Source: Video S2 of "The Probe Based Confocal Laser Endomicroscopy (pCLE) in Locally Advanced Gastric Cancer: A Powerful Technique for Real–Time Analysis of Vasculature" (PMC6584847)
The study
The authors image the stomach lining of 57 living patients with locally advanced gastric cancer during endoscopy, using a confocal probe, and assess vessel shape and size, whether the dye stays inside vessels, and how blood flows.

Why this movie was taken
It is a representative recording from one gastric cancer patient, used to illustrate how vessels and flow are assessed. Fluorescein sodium was injected intravenously (5 ml of a 10% solution) and images recorded within the first 10 min. The single greyscale channel shows fluorescein (bright); no cell type is specifically labelled. One circular field is shown, from a hand-guided GastroFlex UHD probe (Cellvizio). Recordings were made at 12 frames per second, fine enough to follow single red blood cells; the playback speed of this file is not stated, and it may join several sequences. Whether it was taken before or after chemotherapy is not stated. Scale bar 20 µm.

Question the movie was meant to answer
What do the vessels in this field look like, and how does blood move through them, if movement can be seen?

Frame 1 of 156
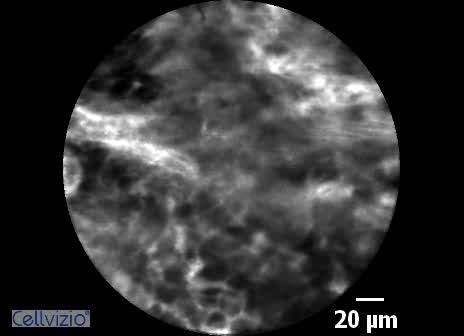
This is the living stomach lining of a patient with gastric cancer, where epithelium and tumour cells lie in a stroma fed by small vessels. Injected fluorescein travels in the plasma; red cells exclude it and should pass as dark shadows in a bright lumen, so their movement reports flow. Fluorescein is small and enters the interstitium even in healthy mucosa, but tumour vessels, often driven by VEGF, tend to be tortuous, uneven and leakier. In normal gastric mucosa, capillaries form a regular mesh around the pits. The recording asks how far this tissue departs from that order, and whether blood moves.

Here the tissue looks disorganised, with no regular pits or capillary mesh. Dye has already reached the extracellular space: it outlines dark, roughly 10–15 µm bodies, probably cells that exclude it, crowded in irregular clusters. A tapering bright band about 15–30 µm wide and a broader, patchy one on the opposite side could be plasma-filled vessels, but their fibrous texture and ragged edges also fit dye-soaked collagen. Fine parallel streaks beside the patchy band could be stromal fibres or blurred moving blood. Neither lumen nor flow can be established from one frame; dark shadows travelling along a fixed path would identify a perfused vessel.

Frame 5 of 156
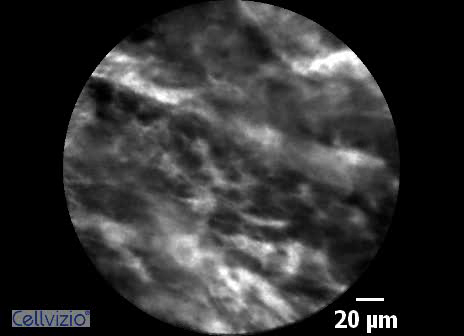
The tissue slides beneath the probe here, and nothing yet shows blood moving through it. The tapering band, its neighbouring dark cells and the branching bright seam between the lower cells all shift the same way by roughly 40–55 µm, which fits breathing, peristalsis or hand movement rather than flow along a vessel. The lower cells now look drawn out obliquely, but they were rounded moments ago, so this is probably shear from scanning moving tissue, not a change in cell shape.

The tapering band has lost its finely split, fibrous end, and the parallel streaks beside the patchy band are gone, probably because the optical section now crosses a slightly different depth. Neither band shows two continuous walls or dark red-cell shadows, so dye-soaked stroma remains as likely as a vessel. Coarse, ragged bright strands entering below the cell cluster show that dye-filled extracellular space continues there, still without a regular capillary mesh.

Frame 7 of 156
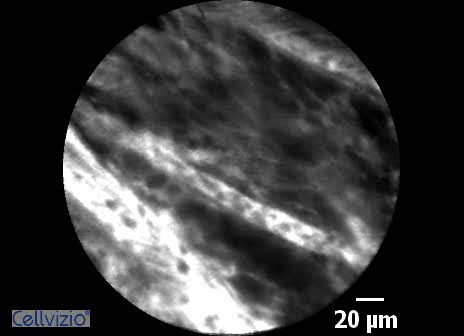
The view jumps to different tissue in a single step, too abruptly for vessels to dilate or fill, so the probe has moved or the recording has been cut. Here the best vessel candidates so far appear: two roughly parallel, dye-rich bands, one about 15–20 µm wide and fairly even, the other about 30–45 µm wide, flaring and losing its clear margin on one side.

Both bands hold discrete dark bodies about 5–10 µm across, in the size range of red or white blood cells excluding fluorescein from plasma. If these are lumens, their spacing suggests relatively few cells in the plasma, though saturation may hide others. The fine streaks inside the wide band leave dye-soaked collagen with embedded stromal cells possible, and the blurred margin could reflect leakage or an oblique section. Larger dark ovals between the bands are probably stromal or tumour cells. Flow remains untested until these bodies move relative to the band edges.

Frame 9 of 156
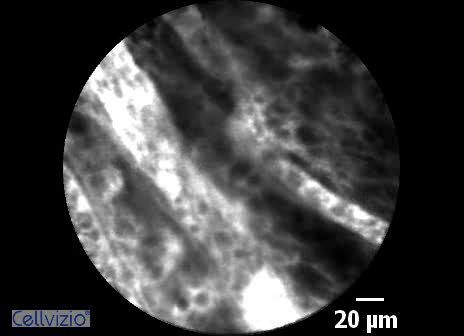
The same stretch of stroma probably remains under the probe, now displaced and cut at another depth. The narrow band with its dark flank persists, shifted by a few tens of micrometres, while its upstream or downstream continuation fades into a patch of dye-rimmed cells. Its remaining segment, about 15 µm wide, has two clear edges and holds dark bodies, which strengthens the case for a small vessel.

The wide band, roughly 35 µm across, now contains many crowded dark bodies of about 4–8 µm, the size expected of blood cells in fluorescent plasma. This weakens my earlier suggestion of sparse cells. Farther along, however, it merges into a granular network around larger dark cells, so leaked dye in cellular stroma remains possible. The new saturated pool could be an obliquely cut lumen or extravasated dye.

No body can be followed along a band: the image first holds unchanged, then shifts at once, so it shows neither flow nor stasis.

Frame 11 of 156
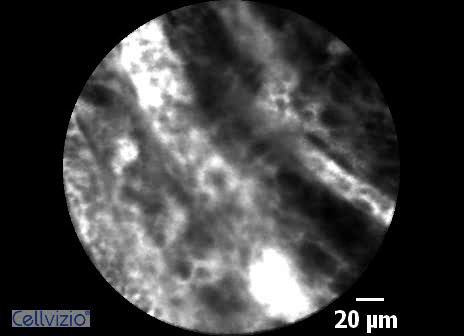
The tissue has moved again under the probe, by roughly 15–25 µm, and the vessel candidates now differ in strength. The narrow band keeps two clear edges and its width, as a vessel would, while the dark bodies inside it have a different arrangement. That could be blood cells replaced by flow, but the image held still and then jumped, so no body can be matched and a small depth change would look the same.

The wide band's saturated part now ends about 50 µm short of where tissue movement alone would place it. It gives way to a granular network around a bright-rimmed dark body about 13 µm across, too large for a red cell and probably a stromal or tumour cell. A lumen dipping out of the optical section above leaky stroma would explain this, as would dye-soaked stroma throughout. The saturated pool moves with the tissue and barely changes shape, so it shows no sign of spreading leakage.

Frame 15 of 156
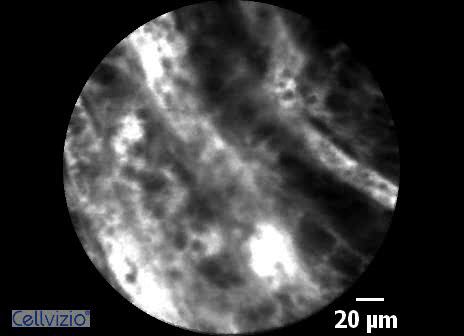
The narrow band looks more like a small vessel. It keeps two clear edges about 15 µm apart, and a fainter continuation now bends toward the patch of dark bodies beyond it, suggesting a curved course. Its finer dark bodies differ somewhat in the two new images while the adjoining stroma keeps its pattern, as some red-cell exchange would produce. Yet its coarse bright stretches stay within about 2–3 µm of their places. At a typical capillary speed of about 0.5 mm/s and 12 images per second, a cell would travel roughly 40 µm between images and the whole pattern would be replaced. Any flow here is therefore probably slow or paused, and its direction and speed remain unread.

The section depth also changed as the tissue slid about 15–20 µm. The bright rim around the large dark cell faded in steps, and the wide band's saturated part shrank to a streak along one edge. The saturated pool, which I said barely changed shape, now ends in a notched margin. A new saturated area holds a dark body about 8 µm across; it could be a lumen entering the section or leaked dye.

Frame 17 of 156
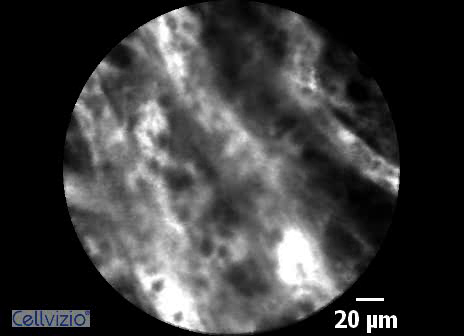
Blood is probably passing through the narrow vessel, and cells in the surrounding tissue now serve as a control. Two dark bodies beside a bright patch in the stroma keep their spacing of about 12 µm as the tissue slides 15–20 µm in one step, so they are probably resident cells. Inside the narrow band the pattern does not travel with the tissue. A bright, cell-free stretch about 10 µm long, perhaps plasma between blood cells, replaces a speckled segment, and dark bodies occupy a previously bright stretch. A small depth change could still mimic this exchange, and no direction or speed can be read.

The newer saturated area behaves differently. Its dark body moves approximately with the tissue, favouring a cell in leaked dye, although a stalled or adherent blood cell would look similar. The second body there is new and ambiguous. The older pool keeps its notch and narrows slightly, showing no spreading leakage. Fibrous streaks partly replace the granular stroma beyond, suggesting another depth.

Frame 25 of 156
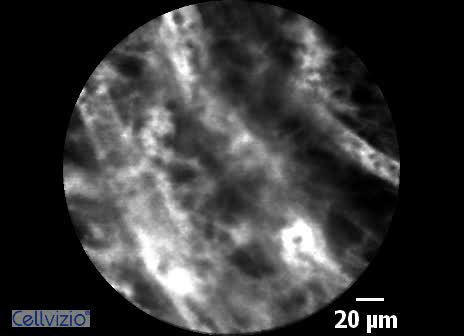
Blood is very probably moving through the narrow vessel, apparently in fits and starts. Its two edges persist about 15 µm apart and the stroma beside it keeps its pattern, yet the lumen behaves unevenly. Its plasma-like stretches and dark bodies hold their places within about 3 µm in two of the steps and change sharply in the other two. In the last step the pattern advances roughly 12 µm along the vessel toward its bend; the earlier sharp change fits about 16 µm the same way, less securely. At 12 images per second those moves mean roughly 150–200 µm/s between near-pauses, although uneven image timing could exaggerate the contrast. Individual cells still cannot be identified with certainty.

The newer saturated area contains a fixed and a mobile body. One stays within about 2 µm of its place relative to the stromal pair, as a resident cell or adherent leukocyte would. The other barely moves at first, then travels about 17 µm along the area toward it over the next two images, and is gone in the last. That favours a blood cell in a lumen over a cell trapped in leaked dye, though two different cells are possible. In the last step this area elongates along a sharp margin as the stromal pair fades, which suggests a depth change rather than spreading leakage.

The older pool contracts and comes to surround a dark body of about 6 µm, through shifting internal gaps. A blood cell in an obliquely cut lumen is possible, as is a cell in leaked dye.

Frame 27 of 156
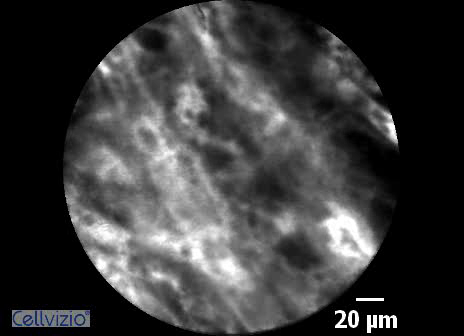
The probe has largely lost the vessel that gave the best evidence of blood flow. The tissue slides about 25–35 µm between one image and the next (each image is stored twice, so the apparent pause is not tissue at rest), leaving only a short, mottled piece of the narrow vessel in view. Its blood can no longer be compared over a useful length. That is loss of view, not evidence that flow stopped.

The older pool moves with the neighbouring large dark cell, but the discrete 6–7 µm body inside it has given way to an irregular, dimmer hollow about 12–15 µm long. A deeper or shallower cut through dye around one or more stromal cells would explain this; so would blood cells rearranging in an obliquely cut lumen. Depth probably did change, since the newer saturated area loses its sharp margin and a bright-rimmed dark body, about 12 µm across and probably a cell, appears in nearby stroma. The saturated dye therefore still gives no sign of active spreading.

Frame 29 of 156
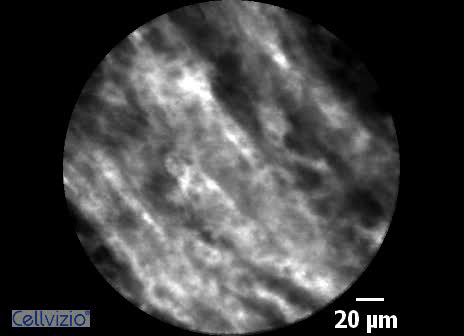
The stroma itself has not remodelled: it slides about 70 µm under the probe between successive images, bringing adjoining tissue into view. A cluster of dark cells and bright seams moves together with its spacing almost unchanged, so this is bulk movement by breathing, peristalsis or the hand, not flow. The older pool has been carried out of view and the narrow vessel can no longer be recognised as a lumen, so neither flow nor leakage can be followed there.

The newly seen stroma is more aligned, with long parallel strands about 6–13 µm wide between dark cells or gaps. Because the cell cluster is not strongly sheared, the alignment is probably real, although motion blur may exaggerate it. The strands lack paired walls and distinct blood-cell shadows, so dye-soaked collagen is likelier than capillaries. The bright-rimmed stromal cell no longer shows its ring where this movement should place it, suggesting another change in depth.

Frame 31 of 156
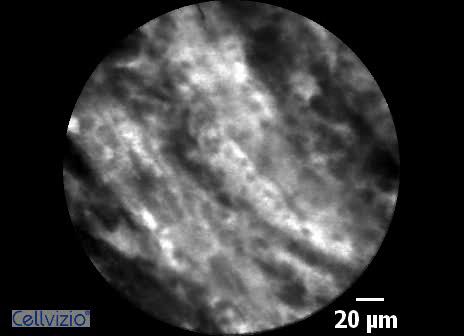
The stroma slides about 30–35 µm between successive images. A pale rounded body, the dark lobe beside it and the paired strands move together, so this is again bulk tissue motion.

What comes into focus is a stronger vessel candidate. The patchy bright seam beside the dark cells now reads as a nearly continuous dye-rich band, about 15–20 µm wide and over 100 µm long, bordered by a dark strip on one side and partly by a fine dark line on the other. Several dark bodies of about 3–6 µm dot it, as blood cells in fluorescent plasma would. My view that these strands were likelier collagen now looks too general: this one may be a small vessel cut lengthwise, though dye-soaked stroma with embedded cells remains possible.

Filling is an unlikely cause, because the neighbouring granular stroma changed texture in the same step, suggesting a different depth. One view of this band cannot show flow.

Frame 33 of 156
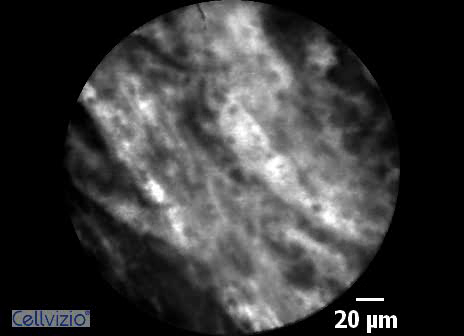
The band beside the dark strip holds up as a small vessel candidate, but it gives no sign of flowing blood. The tissue slides about 15–25 µm between successive images, and the band moves with the surrounding stroma. Near its narrow end, a dark body of about 5 µm moves by nearly the same amount. That favours a resident cell in dye-soaked stroma, or a blood cell that is stalled or adherent, over a freely flowing red cell.

The opposite segment changes more. It looks smoother and brighter, widens to roughly 20–25 µm, and contains a newly distinct dark body about 8 µm across near its rounded end. Flowing plasma and a white blood cell could produce this, but the rimmed cells just beyond have faded too, so a section nearer the middle of the lumen is likelier than dilation or filling. An uneven calibre would suit a tumour vessel, though changing depth prevents a firm reading.

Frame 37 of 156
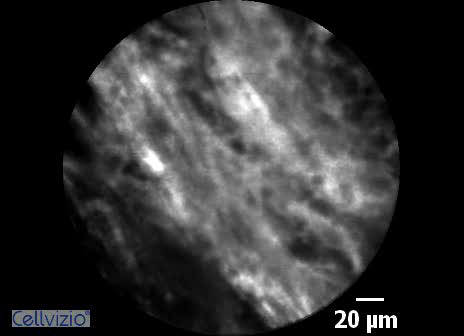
Blood may be moving through part of this vessel candidate, but the evidence is mixed. The stroma shifts about 20 µm in two steps, and the dark body beside the band travels with it, making it a resident cell and a useful reference. Relative to that cell, the 8 µm body near the band's rounded end disappears in the first step. A dark, notch-like gap then crosses almost the same place in the second. The most saturated stretch farther along also dims to grey. Blood cells and plasma being exchanged could do this.

Against free flow, a bright streak along one edge of the band, with small dark bodies beside it, keeps pace with the tissue in both steps. That fits dye-soaked wall or stroma, or slow plasma near the wall. The far segment also loses its outline as nearby stroma softens, so a changing depth remains a strong alternative. The compact saturated patch in the stroma across from the band moves with the tissue without spreading, so leakage is not visibly advancing.

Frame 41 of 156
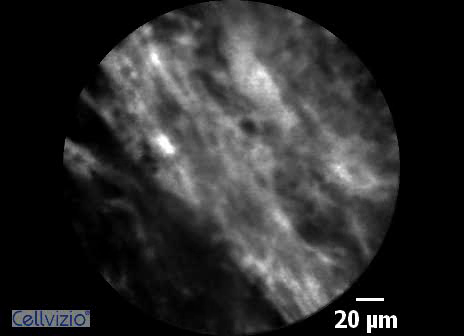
The vessel candidate still gives no followable blood flow. The stroma slides about 10 µm and then about 7 µm over successive images, and the dark resident cell and its fainter neighbour keep a spacing of about 15 µm. Relative to them, the gap across the band fills with dye in the first step, but a dark body of about 4 µm stays where its edge was, moving with the tissue. That suggests a stalled or adherent blood cell, or a stromal cell. It disappears in the second step, leaving a smoother, dimmer band.

The bright edge streak and its small dark bodies, which I used as evidence against free flow, vanish in the first step, so that argument weakens. Passing plasma could erase them, but strands beyond the band also fade and blur, so a depth change is likelier. The compact saturated patch moves with the stroma and shrinks slightly, giving no sign of spreading leakage.

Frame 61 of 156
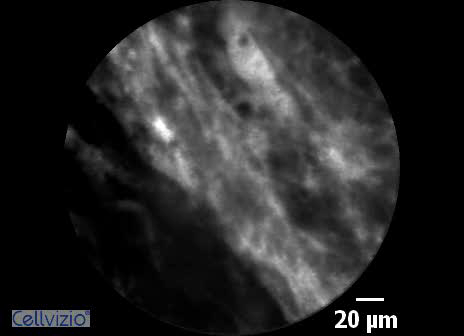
Blood is probably moving in the band beside the resident cell, and it appears to reverse. The stroma drifts about 10–15 µm, with a brief sideways swing, but the resident cell and the compact saturated patch keep their spacing within about 1–2 µm. Against them, a dark body about 7 µm across enters the section inside the smooth, dye-filled band at frame 55, about 53 µm from the resident cell. By the next image it is about 10 µm closer, it stays there for another, and by frame 61 it has backed away about 9 µm. The band's margins do not follow these moves. This favours a perfused vessel about 20–25 µm wide over dye-soaked stroma, and replaces my view that this band shows no followable flow.

At 12 images per second each excursion is about 100–130 µm/s, but playback timing is uncertain. Back-and-forth blood-cell movement is a recognised defect of tumour vessels on this kind of imaging, though aberrant flow is rarely detected in gastric cancer (PMC5575283). Tissue movement or probe pressure squeezing a slack vessel could also cause it. The body could be a red cell in sluggish plasma or a leukocyte; different cells crossing the section, or a depth change, remain possible. The saturated patch does not spread, so leakage is not visibly advancing.

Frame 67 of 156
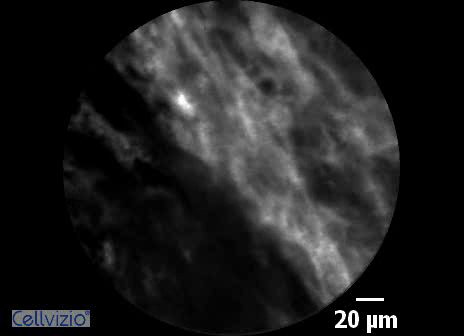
Blood in the band beside the resident cell is probably sluggish, and it continues its latest move. The stroma slides about 25 µm in three steps, and the resident cell and saturated patch keep nearly the same spacing. Against them, the dark body shifts another 4 µm or so along the band, farther from the resident cell. Its whole path, an approach, a pause and a retreat, fits one blood cell oscillating in slow plasma better than a resident cell or a leukocyte rolling steadily one way, although separate cells could mimic it.

The body looks fainter at its last position and is gone one step later, although tissue movement alone would have left it in view. It may have sped up or left the optical section. A depth change is likely, because the bright stroma on the far side of the band fades too, and the band's smooth, dye-filled stretch later dims to a streaky grey. That dimming therefore does not show dye washing out. The saturated patch still does not spread, so leakage is not visibly advancing.

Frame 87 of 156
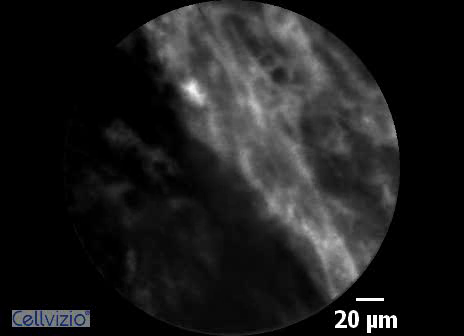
The stroma on either side of the dark strip is shearing. The saturated patch, the resident cell and the bright streak beside them travel together, ending about 10 µm from where they began. Across the strip, the dim strand slides in a different direction, shifting about 20 µm relative to them and roughly parallel to the strip. The strip is therefore probably a cleft or slack plane between two pieces of mucosa, such as a fold or gland space, moved separately by breathing or probe pressure. Uneven depth may contribute, since the strand also dims.

Blood flow gains no new support. No dark body can be followed along the band, and its main streaks and mottling keep pace with the resident cell. That favours dye-soaked stroma in this section, although cell-free plasma would also look featureless, so my reading of slow, reversing flow here still rests on one body seen in five images. The resident cell's neighbour shows a clearer dye rim at similar spacing, as a second stromal cell would. The saturated patch does not spread, so leakage is still not visibly advancing.

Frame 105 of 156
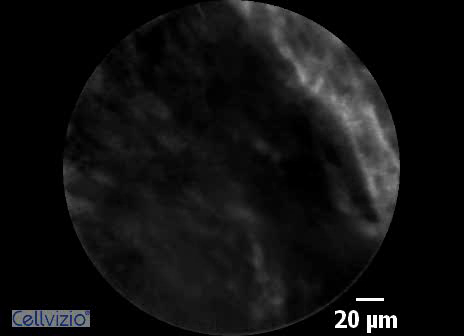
The two sides of the dark strip are sliding past each other, which strengthens the case for a cleft or slack plane between separate pieces of mucosa. After a slow drift of about 8 µm, the bright stroma, with its resident cells and saturated patch, moves roughly 85–90 µm and largely leaves the view. A faint streak across the strip moves a similar distance in a different direction, so the two sides shear by about 100 µm, nearly parallel to the strip. Breathing, peristalsis or probe pressure could drive this. The newly exposed cleft tapers to a point where a dim strand meets the bright stroma, as a fold or gland opening might.

The bright stroma's margins, including rims about 15 µm apart with a dimmer centre, travel with the tissue. They could be vessel walls or dye-soaked matrix, but no dark body passes between them, so flow gains no support. The saturated patch keeps its compact form until it exits, with no sign of spreading leakage.

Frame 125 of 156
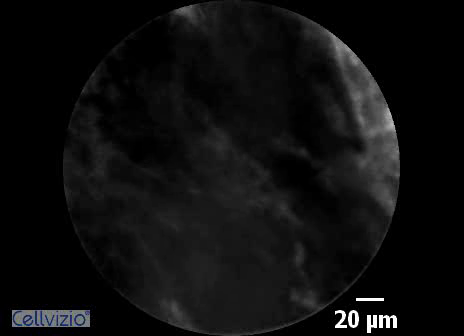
The two sides of the cleft keep sliding as partly independent pieces of mucosa, then nearly settle together. The bright stroma and the cleft's pointed end move about 50 µm, mostly early, while the dim tissue opposite moves about 30 µm in another direction, toward the cleft. They shear by about 60 µm, with some convergence. Beyond the point, hazy tissue joins the bright stroma and travels with it, so the cleft appears closed at that end. This fits a fold or gland recess cut obliquely; breathing or probe pressure probably drives the movement.

The paired rims now look less like vessel walls. Early on, dye-filled bridges join them around dim, roughly 10–15 µm compartments, as extracellular dye around stromal cells would; the outer rim is then largely carried past the edge of the view. Even when the tissue is almost still, no dark blood-cell shadow can be followed through the bright stroma. Flow gains no support, but with no clear lumen in view this does not show stasis. No bright area visibly spreads either.

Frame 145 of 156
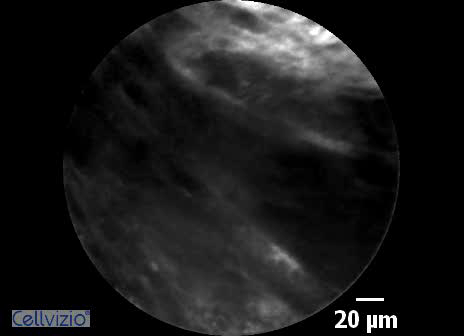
The two sides of the cleft stay loosely coupled, then separate from view as the tissue is pulled along. The pointed end drifts about 10 µm and comes back, then slides about 50 µm within two images and is lost, with only dim, folded strands left. Bright tissue then appears too abruptly for dye arrival, first as a block with a straight margin, then with different architecture one image later, so the probe has probably reached adjoining mucosa or another depth.

Before leaving, the paired rims come fully back into view as the tissue drifts, around dim, rounded compartments about 14 µm wide with dye-filled bridges between them. Cells bordering the cleft, perhaps its epithelial lining, now seem likelier than a vessel lumen.

The new tissue contains a dark oval about 50 µm long, edged by a bright streak. This could be a gland space, a cell cluster or a gap in dye-soaked stroma; motion may have drawn out the streaks. No lumen with travelling blood-cell shadows is visible, so flow remains untested here, and brightness alone cannot establish leakage.

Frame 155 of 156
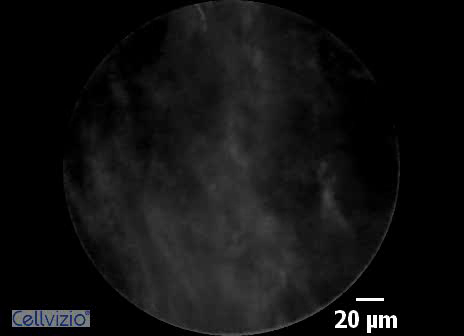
The mucosa is carried past the probe and then slips out of focus, so the recording ends without another test of blood flow. After an abrupt change of view, a chain of dye-rich segments appears along a dark space up to about 40 µm wide, perhaps a gland opening or fold. The segments are about 15–20 µm wide and finely mottled. Blood cells in plasma could produce that mottling, but ragged edges and gaps fit dye-soaked lamina propria at least as well. The next new image falls on different strands, so nothing can be followed inside the chain.

Those later strands, about 75 µm apart, slide about 20 µm and then fade along with the surrounding stroma. Plasma leaving a vessel would not dim everything together, and dye clearance would probably be slower; loosening contact or a depth change is likelier.

Across the whole movie, disordered dye-filled stroma is clear. Slow, uneven blood movement is very probable in the narrow vessel and probable, with a reversal, in the wider one. Dye outside vessels was present from the start, but I saw no advancing leak.

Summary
Gastric mucosa receives fluorescein in plasma. Red cells exclude the dye, so their moving shadows can report flow, while dye entering the stroma outlines cells and matrix. This tissue showed no regular pits or capillary mesh, and dye already lay outside vessels at frame 1. In frames 7–25, a gently curved band about 15 µm wide kept two clear edges while its contents alternately held still and shifted, making it the best vessel candidate. A wider band beside it merged into granular stroma. From frame 31, adjoining stroma showed aligned strands and another possible vessel, where one dark body moved to and fro in frames 55–63. During frames 67–145, tissue on either side of a dark cleft sheared, probably driven by breathing, peristalsis or probe pressure. At frame 155 the whole field was dim, more consistent with lost contact or focus than with dye clearance. Repeated tissue movement and depth changes limited every reading. The file holds 78 distinct images, each stored twice, so apparent pauses between paired frames are not tissue at rest. Times are frame numbers because playback speed is unknown.

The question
The movie answers partly. The vessel candidates are few, disordered and uneven: one is narrow, curved and well edged (about 15 µm, frames 7–25), another is wider with poorly defined margins (about 20–25 µm, frames 31–67), and no regular capillary network appears. Related work from patients counts gastric capillaries above 15 µm as enlarged (PMC8548395), so the wider one would qualify if it is a capillary. Blood movement is very probable in the narrow vessel, because its contents changed sharply in some steps while the neighbouring stroma kept its pattern (frames 15–25). The best-matched shift was about 12 µm toward the vessel's bend (frames 23–25), while in other steps the contents stayed within about 3 µm, so flow looked slow and uneven. If the images are 12 per second, the faster moves were roughly 150–200 µm/s. In the wider band one dark body approached, paused and retreated by about 10 µm (frames 55–63), suggesting sluggish, reversing flow. Extracellular dye is clear, yet no leak visibly advanced. Fluorescein also enters healthy interstitium, so abnormal leakiness is unproven.

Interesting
First, blood movement seemed intermittent in one candidate and reversing in another (frames 17–25 and 55–63), and a second dark body travelled about 17 µm along a saturated area before disappearing (frames 17–23). Back-and-forth flow is a recognised defect of tumour vessels, but aberrant flow is rarely detected in gastric cancer (PMC5575283). Compression by the probe, tissue movement or uneven image timing could mimic it. Confidence is moderate for movement, low for a tumour cause; timestamped imaging at steady contact pressure, with labelled red cells and leukocytes, would test it.

Second, mucosa on opposite sides of the cleft sheared by up to about 100 µm (frames 67–125). This could mark a fold, gland recess or weak attachment within tumour tissue. I am fairly confident of the relative movement, less so of the structure. Depth imaging, a biopsy matched to the site and a respiratory trace would test it.

Third, compact, very bright patches moved with the stroma without spreading (frames 9–25 and 37–105). They could be obliquely cut lumens or dye trapped by matrix or in small spaces; the travelling body favours a lumen for one of them. Confidence is low because of saturation and changing depth. Imaging at lower gain, a larger plasma tracer and endothelial and collagen staining of matched biopsies could distinguish these.

